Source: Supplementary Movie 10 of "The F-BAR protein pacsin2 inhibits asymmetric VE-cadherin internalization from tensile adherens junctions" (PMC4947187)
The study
The authors use cultured human umbilical vein endothelial cells (HUVECs) to study cell–cell junctions built on VE-cadherin, and what the membrane-binding F-BAR protein pacsin2 does there. They focus on focal adherens junctions (FAJs): interrupted junction fragments, perpendicular to the cell border and connected to pulling actin bundles. The 'front' of a moving FAJ is the side of increased pulling; the 'trailing end' is the opposite end.

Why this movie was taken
It is a photobleaching (FRAP) experiment on junction protein mobility. Cells express pacsin2-GFP and α-catenin-mCherry; only the mCherry signal is shown, in greyscale. α-catenin marks the adherens junctions. Two recordings of pacsin2-positive FAJs are side by side: left, bleached at the front ('Front of junction'); right, bleached at the trailing end ('Trailing of FAJs'). A white square, seen in the last frame, probably marks the bleached area (9.64 µm² in the methods). Confocal, one frame every 1.57 s, printed clock 0 to 224 s, including before and after bleaching. No scale bar.

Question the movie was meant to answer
What happens to α-catenin fluorescence in the bleached area over time, and how do the two junction sites compare?

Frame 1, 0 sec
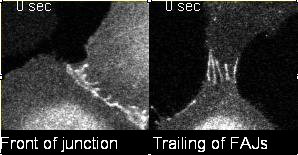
Endothelial cells hold together here through VE-cadherin, which binds its counterpart on the neighbouring cell and, inside each cell, carries β-catenin and α-catenin. α-Catenin couples this complex to actin, directly and through partners such as vinculin, so it sits where actomyosin pulls on the junction. When the pull is perpendicular to the border, the junction breaks into focal adherens junctions. Pacsin2, an F-BAR protein that binds curved membrane, is present at these junctions but not displayed; only α-catenin-mCherry is shown.

In the left recording, α-catenin lines a contact beside a cell-free gap, with short, jagged fingers reaching into one neighbour. In the right one, two cells stay joined by a narrow bridge, and about five separate α-catenin streaks run along its length, as expected if tension stretches the adhesions between the cells. Both cells also hold a diffuse α-catenin pool, brightest over the thick cell body, probably cytosolic and a possible source of replacement molecules.

No junction segment is obviously missing, so this looks like the state before bleaching. Bleaching will destroy mCherry fluorescence locally without removing the protein; any return of signal will then report unbleached α-catenin moving in, by exchange with the cytosol, by movement along the junction, or by shifting of the junction itself.

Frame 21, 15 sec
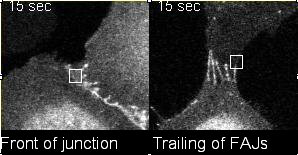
Photobleaching has now marked the α-catenin held in one small part of each junction. Both junctions were steady until 6 s, and the loss appears abruptly at 7 s inside the squares, so it reflects destroyed mCherry rather than junction disassembly. At the front, the contact line beside the gap loses about half its signal, while the fingers just outside keep theirs. In the right recording, the outermost streak loses roughly three quarters of its upper, trailing signal but keeps its lower part, leaving a bleached and an unbleached stretch within one adhesion.

By 10 to 17 s the two sites already behave differently. The front square has regained about a third of its loss, as a broad haze rather than a sharp line. At the trailing end, the cytosol beside the streak refills within seconds, as expected for free α-catenin diffusing across about 3 µm, but the streak stands above it by only about a fifth of its former excess. Returning cytosol must also contribute at the front, so this early gain does not yet prove exchange of junction-bound molecules.

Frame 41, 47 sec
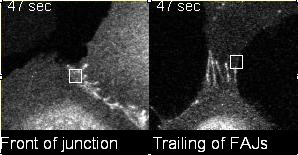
The front of the junction has regained most of its lost α-catenin about 40 s after bleaching, while the trailing end has not. Corrected for fading, the front square recovers almost four fifths of its loss, with a half-time of about 10 s, whereas unbleached parts of the same contact stay roughly level. The signal returns as a broad patch, only partly as the former sharp line. The patch is brighter than the cytosol of either cell nearby, so it probably lies where thin margins of the two cells overlap. In other HUVEC cultures, such overlapping lamellipodia form VE-cadherin plaques (PMC5738342). Membrane-bound α-catenin could therefore be returning, but the summed cytosol of two overlapping cells would also look bright.

At the trailing end, the streak stays at about a fifth of its former excess over cytosol, with no rise after the first seconds. Its unbleached lower part persists just below, so α-catenin is neither exchanging nor sliding quickly along this adhesion. Slow release from the cadherin–actin linkage is a likely reason.

The neighbouring bridge streak is thinning in its middle, perhaps because its two halves are under opposing pull.

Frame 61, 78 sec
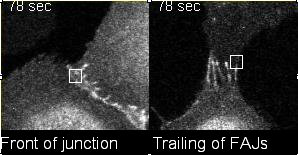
Recovery of α-catenin at the front has levelled off about 70 s after the bleach, and the trailing end still shows none beyond its early step. The front square stays a broad patch close to its original overall brightness once fading is allowed for, but the sharp line inside it remains weak. Either freshly supplied α-catenin now spreads over an overlap of the two cells, or cytosol makes up much of the patch. The trailing streak remains at about a fifth of its former excess, and the boundary within that adhesion is preserved, which fits a pool held stably by cadherin and actin.

Beyond the front square, one finger near the bleached patch loses α-catenin along its shaft, leaving its tip as a separate dot, and a thick segment farther along thins by about 65 s. Actomyosin pull may rearrange complexes here, although local loss could contribute.

The bridge is also being remodelled. Its leftmost streak has moved about 0.7 µm toward the lower cell since the start, while the streak beside the bleached one is coming apart: its upper piece has shifted about 0.5 µm toward the upper cell and the middle keeps fading. Its two ends may be pulled by different cells.

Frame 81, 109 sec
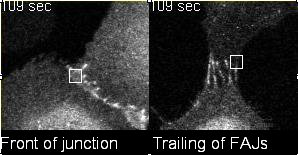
The adhesion beside the bleached trailing streak has now separated into two pieces. By about 100 s the α-catenin between them has fallen nearly to the level of the surrounding cytosol, while the upper piece stays bright and compact and the lower one remains at the lower cell's edge. As the pieces move apart, opposing pulls could be splitting the adhesion, or its trailing part could be detaching into the upper cell. In a companion recording of this study, α-catenin fragments left moving adhesions at the trailing end after pacsin2 had gone, but pacsin2 is not displayed here.

The bleached sites keep their contrast. The front square holds its recovered, diffuse patch; the single bright grain of 78 s was gone within 5 s, so it was noise or a very short-lived cluster. The trailing streak remains at about a fifth of its former excess, with no further gain about 100 s after the bleach.

Along the front contact, the detached finger tip persists as a dot and a curved finger farther along is fainter, without disappearing. A short, bright finger beside the gap remains strong, so remodelling there is selective and modest.

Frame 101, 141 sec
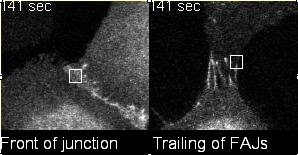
The two halves of the split bridge adhesion keep moving apart: since the start the upper piece has travelled over 1 µm toward the upper cell and the lower piece about 1 µm toward the lower cell. The other left-hand streaks continue toward the lower cell too, so the upper piece is not simply carried by a drifting field. This fits adhesions under pull whose trailing parts can be left behind.

The trailing end of the outermost streak still does not refill, more than 130 s after the bleach. Its unbleached part, however, now creeps slightly into the lower edge of the square while its lower end retracts, so this remnant shifts or shrinks toward the upper cell rather than being drawn down. The signal at that edge is movement, not exchange.

At the front, the square keeps its recovered patch, by now about as bright as the unbleached contact line beside it, which has itself dimmed and broadened. From about 130 s, α-catenin begins to spread beyond the square over the neighbouring cell's edge by the gap, probably as the two cells enlarge their overlap. The detached dots and the curved finger persist, so finger loss is limited.

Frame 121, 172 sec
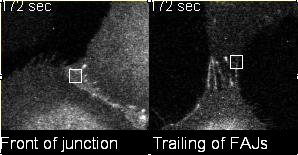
The neighbouring cell's free edge beside the front contact is drawing back, leaving thin spikes, probably retraction fibres still attached to the substrate. Its thin sheet has withdrawn by about 1.5 µm since the start, while the spike tips have hardly moved. At the same corner, the α-catenin-rich area just outside the square holds its new, wider extent. The contact may therefore be spreading over a cell that is giving way.

The bleached sites still differ about 165 s after the bleach. The front square holds its recovered patch, comparable to the unbleached contact line beside it, though without a crisp line. The trailing streak stays at about a fifth of its former excess except at the square's lower edge, where its unbleached part has crept in by roughly half a micrometre. A tightly held cadherin–actin pool remains a good explanation there.

In the bridge, the split streak's upper piece is now a compact bright dot, close to 1.7 µm from its starting place. Below, a thin α-catenin line and a brighter spot mark the lower cell's concave margin, as they have since the start, consistent with a cell edge under tension.

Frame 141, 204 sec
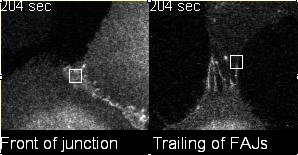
The front contact is now spreading at its corner beside the gap. From about 186 s, α-catenin in the area just outside the square rises again and extends farther over the neighbouring cell, whose free edge keeps withdrawing and leaving spikes. One cell probably extends its margin across the other and builds new adhesion there; in other HUVEC cultures, overlapping lamellipodia form new VE-cadherin adhesion sites (PMC5738342). Greater overlap of the two cytosols would also brighten this area, and actin is not labelled. The short, bright finger beside the gap weakens over the same period, so old adhesion is being lost as contact area is gained.

Inside the front square, the recovered patch is unchanged and no crisp line has re-formed. At the trailing end, almost 200 s after the bleach, the streak still stands at about a fifth or less of its former excess over cytosol, apart from the unbleached part at the lower edge. Longer waiting has not closed the gap between the sites.

The bridge streaks persist and keep the two cells joined, their lower ends now more than 1 µm nearer the lower cell's body. The α-catenin spot and thin line on the lower cell's concave margin also remain.

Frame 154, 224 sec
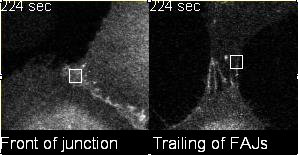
The movie ends with α-catenin largely restored in the front square but not at the trailing end, about 217 s after the bleach. Corrected for fading, the front square is at about four fifths or more of its lost signal and its former line region is as bright as the unbleached contact beside it, although this neighbour has dimmed and no crisp line has returned. The trailing streak keeps only about a fifth of its former excess over cytosol. This favours faster supply of α-catenin at the front and a long-lived cadherin–catenin–actin pool at the trailing end. The caution is that the front square covers an overlap of two cells, where refilled cytosol and spreading margins add signal that a thin bridge edge cannot show.

The front contact continues to change shape. Its α-catenin-rich corner has spread more than 1 µm over the withdrawing neighbour, while the loose mesh at the far end keeps its bright patches without a clear change.

In the bridge, the split streak's two pieces have moved about 1.9 µm up and 1.7 µm down from their starting places. The upper one persists as a lone dot in the upper cell's side, and the other streaks still join the cells.

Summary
VE-cadherin joins these endothelial cells, and α-catenin links it to actin, so the junctions bear tension while their components can exchange. Until 6 s, α-catenin marked a fingered contact beside a gap (front) and separate streaks across a narrow bridge (trailing). At 7 s, bleaching had darkened one patch in each. The front patch regained most of its signal within about 40 s, as a broad haze with little of the original sharp line; the trailing streak regained almost nothing after the first seconds.

Meanwhile the unbleached adhesions changed. At the front, one finger lost its shaft and left a dot, but most fingers persisted. The neighbouring cell's free edge withdrew by about 2 µm, leaving spikes, and from about 130 s, more strongly after 186 s, the α-catenin-rich contact spread over it. In the bridge, the leftmost streaks moved toward the lower cell, which fits a pull from that cell and makes the upper ends trailing, while one streak split in two. The cells stayed joined, probably by remodelling adhesions under load.

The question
Α-Catenin fluorescence falls abruptly at 7 s at both sites, and the sites then differ. Corrected for fading, the front square recovers about four fifths of its loss with a half-time near 10 s, then levels off. The trailing streak, measured above the cytosol beside it, stays at about a fifth of its former excess from 10 to 224 s; the faint signal at the square's lower edge is the unbleached part creeping in. α-Catenin therefore appears to be supplied readily at the front and held at the trailing end. A companion photoswitching movie points the same way: its caption reports new α-catenin joining the front and old protein relocating to the trailing end. The comparison here remains one example each. The front square covers overlapping cell margins, so cytosol and spreading contribute to its recovery and a sharp line never clearly returns; the share from bound molecules is unresolved. Many junctions, with cytosol and membrane measured separately, are needed.

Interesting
First, the streak beside the bleached one comes apart: it thins by 47 s, is divided by about 100 s, and its pieces end about 1.9 µm toward the upper and 1.7 µm toward the lower cell from where they began. The separation is certain. Opposing pulls could split an adhesion, or its trailing part could be internalised, as a companion movie shows for α-catenin fragments once pacsin2 leaves. Image VE-cadherin, membrane and pacsin2 together, and cut actin bundles by laser.

Second, the leftmost bridge streaks shift about 2 µm toward the lower cell at their upper ends, if the square is the bleached area, whereas the bleached streak's remnant retracts from its lower end and moves slightly upward. Neighbouring adhesions in one bridge thus respond differently. Track them with actin labelled and inhibit myosin.

Third, α-catenin spreads at the front corner just where the neighbour's edge withdraws. New overlapping adhesion (such lamellipodia are known in HUVECs, PMC5738342) is plausible but unproven; label actin and each cell separately.

